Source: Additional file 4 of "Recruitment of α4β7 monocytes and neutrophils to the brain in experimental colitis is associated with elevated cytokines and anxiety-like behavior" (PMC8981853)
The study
The authors give mice dextran sodium sulfate (DSS) in drinking water to cause acute colitis, a model of inflammatory bowel disease, and examine circulating immune cells, their interactions with the endothelium of brain vessels, brain cytokines and behaviour.

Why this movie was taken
It compares neutrophils in brain surface vessels of a control mouse (top panel, plain water) and a colitic mouse (bottom panel, day 7 after DSS was started), probably both female. Anaesthetised C57BL/6 mice were imaged by spinning disk confocal intravital microscopy (20X water objective) through thinned skull, in pial vessels of the meninges over the parietal cortex. Fluorescence is shown in greyscale; the signal is PE-conjugated anti-Ly6G, injected intravenously just before imaging, which labels neutrophils. Each panel shows a vessel segment. Vessels were recorded for 1 min; the caption gives 7 frames per second. No clock is printed, and the file seems to contain duplicated frames. Scale bar 25 µm.

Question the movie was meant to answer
How do Ly6G-labelled cells behave in brain surface vessels, and does this differ between control and colitic mice?

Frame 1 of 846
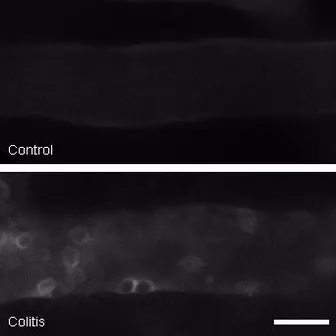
These are two pial vessels of the meninges, each a blood-filled tube about 30–40 µm wide and lined by endothelium, probably venules because leukocytes usually adhere there. In a healthy brain, the endothelium displays few adhesion molecules and most neutrophils pass in fast flow. In inflamed vessels elsewhere, selectins capture neutrophils and let them roll, then chemokine-activated integrins can arrest them on ICAM-1. The movie asks whether inflammation of the colon, far from the brain, shifts neutrophils towards this behaviour.

The control vessel holds no distinct Ly6G-labelled cell at this moment; only its wall and lumen show faintly, probably from free antibody or background. The colitic vessel already holds about ten labelled cells, several against the side wall and others that appear over the lumen but may lie on the near or far wall. Many look like rings because the antibody marks Ly6G on the plasma membrane, and two neutrophils touching at the wall are brightest where their membranes meet. Their round, unsmeared outlines suggest they are moving slowly or not at all, since free-flowing cells should blur into streaks at this frame rate. One frame cannot separate rolling from firm adhesion, and all the cells look intravascular.

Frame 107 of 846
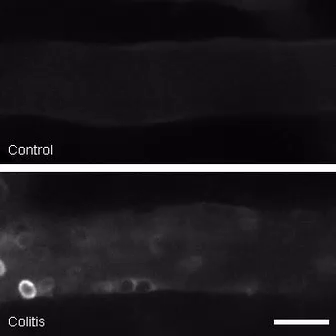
Neutrophils in the colitic vessel now separate into rolling and arrested cells. The touching pair and the neighbouring cell on the same side wall keep their places throughout, about 7–8 s if the file spans the full minute, which suggests firm arrest, probably through β2 integrins binding endothelial ICAM-1. One neutrophil passes along the opposite wall in about 1 s, alternating surges above 100 µm/s with slowing to about 20 µm/s as it changes from a flattened smear to an upright oval, as expected when selectin bonds form and break under shear. Another creeps along the side wall at about 7 µm/s and stops just upstream of the pair. Late in the interval the cluster over the lumen breaks up: one of its cells edges forward, then rolls away downstream at roughly 40 µm/s, so its hold was reversible.

A much brighter, sharply ringed neutrophil has reached the wall beside an arrested cell. It may carry more Ly6G, or the long-resident cells may have bleached. The control vessel still shows no distinct neutrophil, though fast-flowing cells could be missed.

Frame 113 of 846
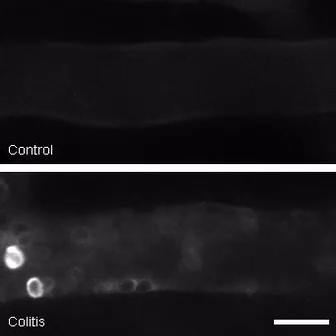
Two neutrophils are now travelling slowly along the colitic vessel in the same direction, most likely rolling. The bright cell at the side wall advances about 3–4 µm and closes on its faint neighbour. A second bright neutrophil enters behind it and moves roughly 7–8 µm. If the file spans the full minute, these steps take about 0.4 s, or roughly 8 and 18 µm/s, far slower than free flow in venules of this size. Rolling at such speeds usually reflects selectin bonds forming at the front and breaking at the rear. The second cell lies over the lumen in this view, so it is probably on the near or far wall. Its outline fills in as it advances, perhaps because it is rotating or its membrane is crossing the focal plane.

Both bright cells are newcomers, which favours bleaching of the long-resident cells, though higher Ly6G remains possible. The touching pair holds its place, and the control vessel still shows no neutrophil.

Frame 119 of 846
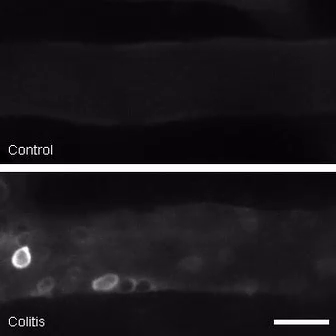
A neutrophil that was rolling along the side wall of the colitic vessel now appears to break free, skip downstream and be caught again. It smears as it passes its faint neighbour, then reappears about 30 µm further on, against the upstream side of the touching pair. Most of that distance is covered in roughly 0.2 s, over 100 µm/s, so it probably lost most of its selectin bonds for a moment. It then stops and sharpens into an oval. The pair may have blocked it, or neutrophil–neutrophil binding (L-selectin on PSGL-1) may have recaptured it. Its dimmer rim leaves some doubt that it is the same cell.

The neighbour it passed stays in place, which supports firm arrest. The second bright neutrophil slows almost to a halt after about 3 µm and draws out a point towards a faint adjacent cell, perhaps a membrane tether to it. The control vessel still shows no neutrophil.

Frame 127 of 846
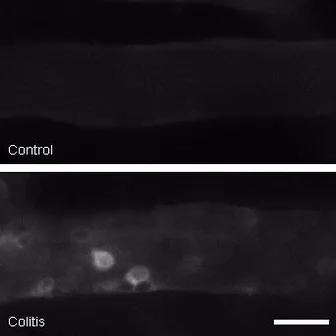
The two bright neutrophils in the colitic vessel both move on, so their halts were brief pauses rather than firm arrest. The oval cell holds against the touching pair, then blurs as it lifts over the first arrested cell and settles about 15 µm downstream on the pair's lumenal side. A bright point where it meets them suggests a contact or membrane tether, perhaps L-selectin on PSGL-1. Adherent neutrophils may thus slow later arrivals as well as obstruct them.

The teardrop cell barely moves at first, its point ending in a bright knob beside the faint cell, then jumps about 37 µm within roughly 0.2–0.3 s, well over 100 µm/s. Its point now faces upstream, as a stretched or broken tether would leave it, though rotation is possible. It dims too abruptly for bleaching alone, so it has probably left the focal plane.

The pair and the upstream wall cell stay put despite this traffic, further evidence of firm adhesion. The control vessel still shows no distinct neutrophil.

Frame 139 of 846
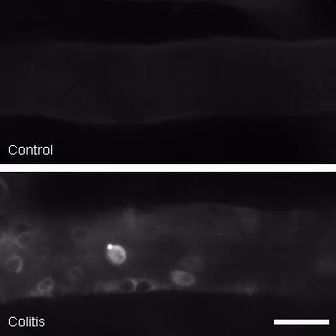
The oval neutrophil in the colitic vessel releases from the arrested pair and resumes slow movement along the side wall. If the file spans the full minute, it creeps across the pair at about 10 µm/s, slips roughly 10 µm within about 0.15 s, then continues at about 15–20 µm/s, probably because endothelial selectins re-engage. The bright point of contact does not persist, so any bond with the pair was brief.

The teardrop cell brakes again, covering only 6–7 µm in 0.85 s. Its trailing point becomes a bright, beaded knob that travels with it, draws closer and swings round the rear. The knob is therefore not fixed to the wall; it may be a recoiling tether remnant or Ly6G-rich rear membrane, although an attached labelled fragment is possible. The body's brighter rim supports a focus shift behind its earlier dimming.

Another ringed neutrophil enters upstream, apparently rolling, while the pair and the upstream wall cell stay arrested. The control vessel still shows no distinct neutrophil.

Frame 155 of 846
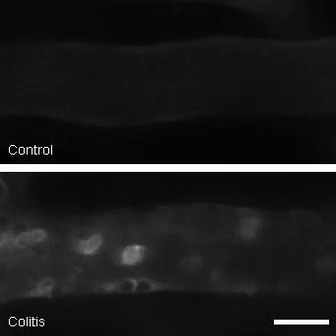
The bright former teardrop neutrophil now shows what looks like true rolling: its body turns as it travels. If the file spans the full minute, it advances 4–5 µm in about 0.4 s while its knob swings over from the rear to the leading side, then almost halts, and the knob halts too. This coupling suggests rotation driven by flow against adhesive bonds, so the knob's earlier swing was probably rotation rather than tether recoil.

The ringed neutrophil that entered upstream speeds up to roughly 65 µm/s and brakes against the rear of this cell, but is no longer distinct in the last image, so the contact was brief. Another moves stop-and-go along the opposite wall: it rolls at about 25–40 µm/s, jumps about 14 µm in 0.15 s, then slows where a faint cell already sat. The oval cell nearly stops by the side wall and dims, probably leaving focus.

Two pale, smeared bodies appear upstream, one over a resident cell; they may be two neutrophils, or one caught before and after a jump within a single exposure. The arrested pair and the upstream wall cell hold, while the control vessel still shows no distinct neutrophil.

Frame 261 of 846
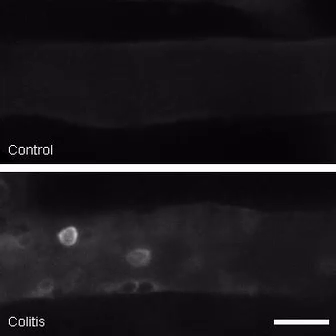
Rolling neutrophils in the colitic vessel now come to a stop, the step that links selectin capture to firm adhesion. The former teardrop cell, which was turning as it rolled, gains only about 1–1.5 µm on the arrested pair over roughly 7.5 s, if the file spans the full minute. Chemokine-activated integrins probably now hold it on ICAM-1. It dims steadily while keeping its outline, which supports bleaching as the reason long-resident cells look faint. Work on pial vessels counts leukocytes as adherent after more than 30 s of attachment (PMC3610295), so its arrest is still provisional.

A very bright newcomer repeats the sequence upstream within about 3 s. It rolls at about 18 µm/s, turning from upright to lying along the flow, slows to 3–6 µm/s, then nearly halts as it rounds up with a small point facing upstream, possibly a tether.

Other neutrophils do not stop. Two roll side by side along the opposite wall at about 40 µm/s on average, with pauses and jumps, and leave. The pair and the upstream wall cell stay put, and the control vessel still shows no distinct neutrophil.

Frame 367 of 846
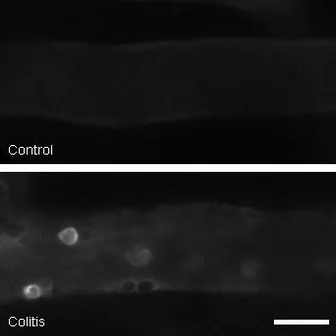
Two neutrophils in the colitic vessel have now changed from rolling to stable adhesion. The former teardrop cell and the bright cell upstream of it each shift by no more than about 0.5 µm over roughly 7.5 s, if the file spans the full minute. That gives the teardrop cell about 15 s nearly at rest, still short of the usual 30 s criterion. The upstream cell keeps its point facing upstream, as expected if a rear attachment resists flow. Neither cell visibly flattens or crawls, so integrins are probably holding them without yet driving spreading.

A third cell, blurred and so probably on the near or far wall, slows to rest further downstream. It rolls about 27 µm over the lumen at roughly 12 µm/s and halts late in the interval; its arrest is provisional.

The arrested pair persists as dark bodies with dim rims, probably because cells that have lost signal still exclude free antibody in the plasma.

Capture remains selective. A neutrophil rolls along the opposite wall at about 40 µm/s, alternately flattening and rounding, and is gone within seconds, while a bright newcomer slows just upstream of the faint upstream wall cell. The control vessel still shows no distinct neutrophil.

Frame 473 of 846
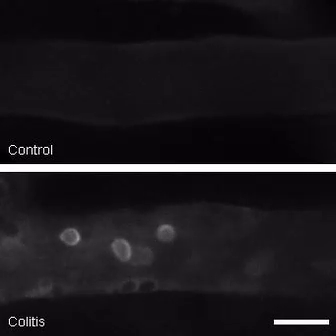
Another neutrophil in the colitic vessel goes from fast flow to near-arrest by way of two cells that have already stopped. It arrives as a smear, brakes in contact with the pointed cell, then moves on at about 20 µm/s and almost halts as an oval on the upstream side of the former teardrop cell. If the file spans the full minute, it stays there for some 5 s, creeping 1–2 µm. The adherent cells may obstruct it or bind it through L-selectin and PSGL-1, while chemokine-activated integrins could stabilise it on the endothelium.

Contact does not guarantee capture. Two later newcomers take the same route, slowing to about 10–30 µm/s beside the new oval cell, then rolling round it and on downstream. The bright newcomer beside the upstream wall cell lets go after about 0.6 s, slows again just upstream of the arrested pair, then rolls past it and away, averaging about 25 µm/s overall.

The teardrop cell shifts by only 1–2 µm and now has about 22 s of near-arrest. The pointed cell and the pair also hold, while the control vessel still shows no distinct neutrophil.

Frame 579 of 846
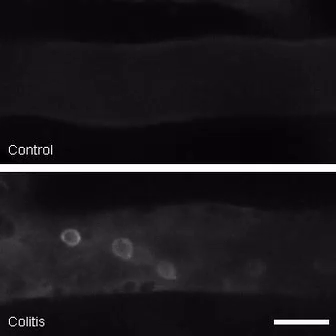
The colitic vessel now holds a steady set of adherent neutrophils while new arrivals keep rolling past, so only some cells complete the step to firm adhesion. The former teardrop cell reaches about 30 s of near-rest, if the file spans the full minute, and roughly meets the usual adhesion criterion, although it is now very faint. The pointed cell shifts less than 0.5 µm, bringing it to about 22 s. The oval cell also holds against its neighbour, to about 12–13 s, but grows rounder and broader, perhaps as it relaxes after arrest or begins to spread; it is not crawling.

After about 3 s with no distinct newcomer, a very bright neutrophil rolls in at about 16 µm/s with a point towards the side wall. Within a second its point faces downstream, probably because the cell has turned; in flow chambers, broken rear tethers can likewise swing ahead of a rolling cell (PMC4928115). It almost halts on wall with no neighbour, surges at up to 40 µm/s, brakes briefly against the oval cell and slips past the pair. Its rapid dimming may combine bleaching with a focus shift. The pair still holds, and the control vessel shows no distinct neutrophil.

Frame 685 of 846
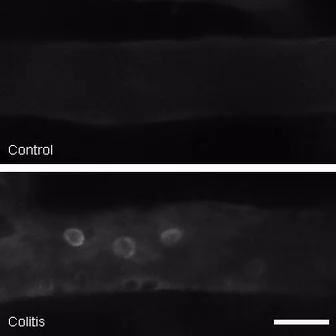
The colitic vessel keeps bringing in rolling neutrophils, but over these 7.5 s, if the file spans the full minute, none of the visible newcomers joins the adherent set. At least four bright or ringed cells enter; three are followed downstream, averaging about 25–60 µm/s in stop-and-go steps. Two of these slow to about 10–20 µm/s beside the pointed or oval adherent cells and cover the gaps at 65–75 µm/s or more, so adherent cells act as brief brakes, by binding or by obstruction. None stays. Passers narrow as well as lengthen, so they are probably deformed by shear and adhesion, not merely blurred by motion.

The pointed cell now reaches about 30 s of near-rest and the oval cell about 20 s. The pointed cell shifts about 0.7 µm while the pair and wall shift 0.2–0.3 µm, too little to call crawling. Newcomers dim within about a second downstream while the pointed cell stays visible, favouring a focus change over bleaching alone. The control vessel still shows no distinct neutrophil.

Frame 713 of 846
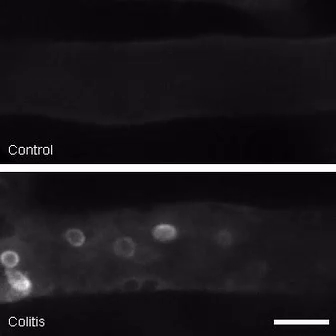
Neutrophil recruitment in the colitic vessel picks up again, and one cell that was passing through now slows sharply. The previous newcomer, beyond the oval cell, drops from about 30–50 µm/s to almost no movement over the last second or so, if the file spans the full minute. That suggests bonds have formed strong enough to stop rolling; it is faint and blurred, and its arrest is provisional.

A bright neutrophil slows to about 12 µm/s against the pointed cell, slips free, slows again against the oval cell, then skirts it, averaging roughly 30 µm/s overall. It alternates between rounder and elongated outlines, probably from shear, adhesion and rotation, but neither contact holds it, and neither adherent cell is dislodged.

Upstream, a ringed neutrophil enters at only about 6–9 µm/s, and an irregular bright body touching it advances along the side wall at roughly 20–25 µm/s. The latter may be a deformed neutrophil or several overlapping ones. The arrested pair holds; the control vessel still shows no distinct neutrophil.

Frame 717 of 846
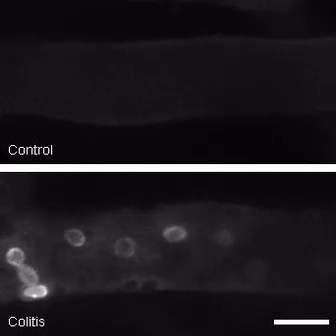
Neutrophils are entering the colitic vessel as a touching group: the irregular bright body resolves into two neutrophils, forming a three-cell chain with the ringed one. This settles the earlier uncertainty in favour of overlapping cells. If the file spans the full minute, the ringed cell advances about 3 µm in 0.28 s (roughly 10 µm/s), while the leading edge at the side wall gains about 7–8 µm. The chain therefore lengthens as it travels, with a narrow bridge between the ringed and middle cells. Homotypic binding through L-selectin and PSGL-1 could link them, though crowding of independently rolling cells is possible.

The wall neutrophil is elongated along the endothelium, probably flattened by shear and adhesion. The cell beyond the oval neutrophil slows to about 16 µm/s, still rolling. The faint neutrophil downstream remains nearly still, which supports its provisional arrest. The pointed and oval cells and the arrested pair hold; the control vessel still shows no distinct neutrophil.

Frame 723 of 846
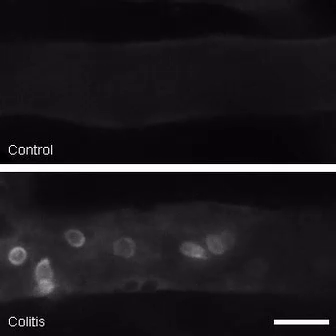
Neutrophils in the colitic vessel are being caught against cells that have already slowed, building a three-cell cluster downstream. The bright cell beyond the oval neutrophil had been rolling slowly, then skips about 15 µm and stops against the faint, provisionally arrested cell, which holds. A newcomer with a tail facing upstream shoots past the pointed cell, smears by the oval one, probably at several hundred µm/s, then brakes on the upstream side of the bright cell. Such braking suggests nearly free flow followed by recapture, probably by endothelial selectins, L-selectin–PSGL-1 contact or physical obstruction.

The upstream chain breaks. The ringed neutrophil nearly halts, gaining about 1 µm in 0.43 s if the file spans the full minute, while the middle cell advances about 7 µm with a bright tip facing upstream, perhaps a tether remnant. The wall cell becomes more compact and stays touching it. So any ringed–middle bond was weaker than the opposing pull of flow and wall adhesion.

The pointed cell, oval cell and arrested pair hold; the control vessel shows no distinct neutrophil.

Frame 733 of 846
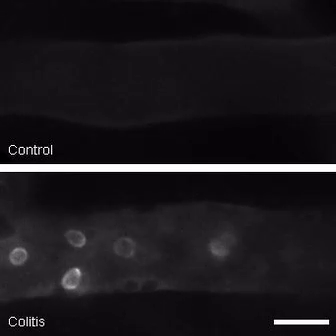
The contacts between neutrophils in the colitic vessel are proving transient, so the three-cell cluster did not last. Its bright middle cell smears and is gone within about 0.3 s, if the file spans the full minute, so its stop was only a pause. The tailed newcomer then rolls about 12 µm at roughly 15–17 µm/s into the vacated place, probably against the same faint cell, which appears to hold. That makes the faint cell look like a repeated braking site.

Upstream, the wall neutrophil loses its brightness and stretches downstream along the endothelium. A pale body continues beneath its partner, sliding about 18 µm in 0.7 s, so it has probably moved along the wall and partly out of focus rather than detached. The partner surges at about 35 µm/s, then slows to a few µm/s. Its bright tip swings from the lumenal side to the downstream side, as expected if shear turns a cell gripped at the wall, so it was probably rolling.

The ringed neutrophil now shifts no more than the pointed cell does, so it is provisionally halted. The pointed cell, oval cell and pair hold; the control vessel shows no distinct neutrophil.

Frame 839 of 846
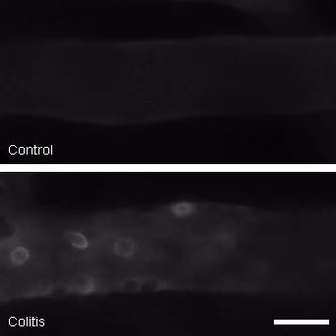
The colitic vessel ends with stable adhesion and rolling still side by side. If the file spans the full minute, the oval neutrophil now passes about 30 s near rest and the pointed cell about 40 s; the ringed cell adds roughly 7.5 s and remains provisional. The pointed cell lengthens, its downstream rim bright and its upstream end faint. A retained rear attachment under flow could explain this, but a focus change could too; it is not clearly crawling.

One newcomer touches the ringed, pointed and oval cells in turn, slowing to about 5 µm/s at the oval cell, then jumps about 34 µm and brakes almost to rest near the faint cell, now dimly visible. The bright-tipped cell jumps about 30 µm and rolls away past the pair at about 40 µm/s; a dim ring stays where it had been, probably the wall neutrophil it was covering. Later, two neutrophils roll along the opposite wall at about 40 µm/s; the first alternately flattens against the endothelium and rounds up.

The pair persists as dark bodies, while the control vessel shows no distinct neutrophil. The contrast fits activated pial endothelium, primed neutrophils or both in colitis, but one vessel per condition cannot separate them.

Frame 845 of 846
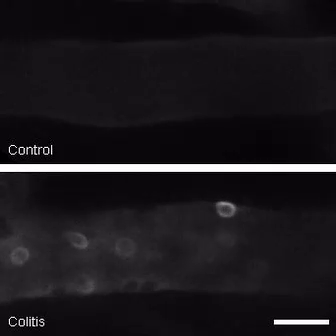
The last neutrophil on the opposite wall of the colitic vessel keeps rolling without arresting. If the file spans the full minute, it covers about 20 µm in 0.43 s (roughly 47 µm/s), but unevenly, at about 40, then 70, then 30 µm/s. Such variation without a full stop fits selectin bonds forming and breaking without integrins taking over. Its bright patch on the lumenal side gives way to a stronger rim along the wall, perhaps because the cell is rotating, and it changes from a blurred, slightly elongated body into a compact ring. The cell also brightens as its rim sharpens, so it is probably moving into focus.

The ringed, pointed and oval neutrophils hold their places, as do the dim cell at the side wall and the arrested pair. Rolling and adhesion therefore coexist to the end, all within the vessel, with no sign of a cell crossing its wall. The control vessel still shows no distinct neutrophil.

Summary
Circulating neutrophils leave flow in steps: selectins capture them and support rolling, then chemokine-activated integrins can arrest them on endothelial ICAM-1. The movie shows the behaviours, not these molecules. Times assume the file spans 60 s. The colitic vessel begins with about ten labelled cells, including a touching pair that holds to the end, outlasting the 30 s adhesion criterion used for pial vessels (PMC3610295). From about 1 s, newcomers move stop-and-go: they mostly average 10–60 µm/s, pause, jump at over 100 µm/s and sometimes turn. One nearly stops by about 11 s and reaches 30 s near rest by 41 s. A pointed cell and, later, an oval cell follow, at about 40 s and 30 s near rest by the end, while a ringed cell stays provisional at about 8–9 s. Most other newcomers pass, including most of a loose three-cell chain at about 51 s that breaks within a second. Rolling and adhesion coexist at 60 s, with no visible crossing of the wall. The control vessel shows no distinct neutrophil.

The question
The movie answers the question partly. In these two vessels the contrast is clear: neutrophils roll and adhere in the colitic vessel, while none is distinct in the control. Frames 1, 473 and 845 show the adherent cells and the empty control; frames 15–31, 107–193 and 595–845 show rolling. No signal moves through the control lumen, even as faint as the dimmest colitic rollers. Very fast cells could still be missed: in the authors' companion control movie, where another dye labels leukocytes, flowing cells appear only as long streaks lasting one or two frames. Generalising to the condition needs more vessels and mice. The control lumen's faint glow fits free antibody, but no labelled cell there confirms it. Blood flow and neutrophil counts are unknown, so the movie cannot separate activated endothelium, primed neutrophils, higher neutrophil numbers or lower shear.

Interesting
1. Newcomers repeatedly brake beside cells that have already stopped, and several touch two or three in turn, slowing to about 5–30 µm/s at each and often jumping between them (frames 377–397, 435–467, 659–677, 735–777). Flowing neutrophils can bind rolling ones through L-selectin and PSGL-1 in vitro, and such secondary capture may matter more in larger venules (PMC5437312). Obstruction alone could also explain it: most contacts fail, and cells also brake on wall with no neighbour (frames 557–559). Compare stopping near adherent cells with stopping on bare wall, with and without PSGL-1 or L-selectin blockade.

2. Neutrophils carry points or knobs that swing from the rear or wall side to the leading side as the cell advances (frames 127–155, 535–551), and cells jump forward abruptly. Rotation under shear is likely. On P-selectin in flow chambers, breaking a rear tether makes a neutrophil jump forward, and some tethers become slings ahead of it (PMC4928115). That this happens here is a weaker inference. Faster imaging with a membrane dye, plus P-selectin or PSGL-1 blockade, would test it.

3. Adherent cells stay mostly rounded and do not clearly crawl (frames 473–845), so arrest may occur without strong signals for spreading or emigration. Confidence is low, since one minute in one focal plane is short. Longer three-dimensional imaging with a label for the vessel wall, with and without added CXCL1, could test whether crawling is only delayed or lacks a cue.

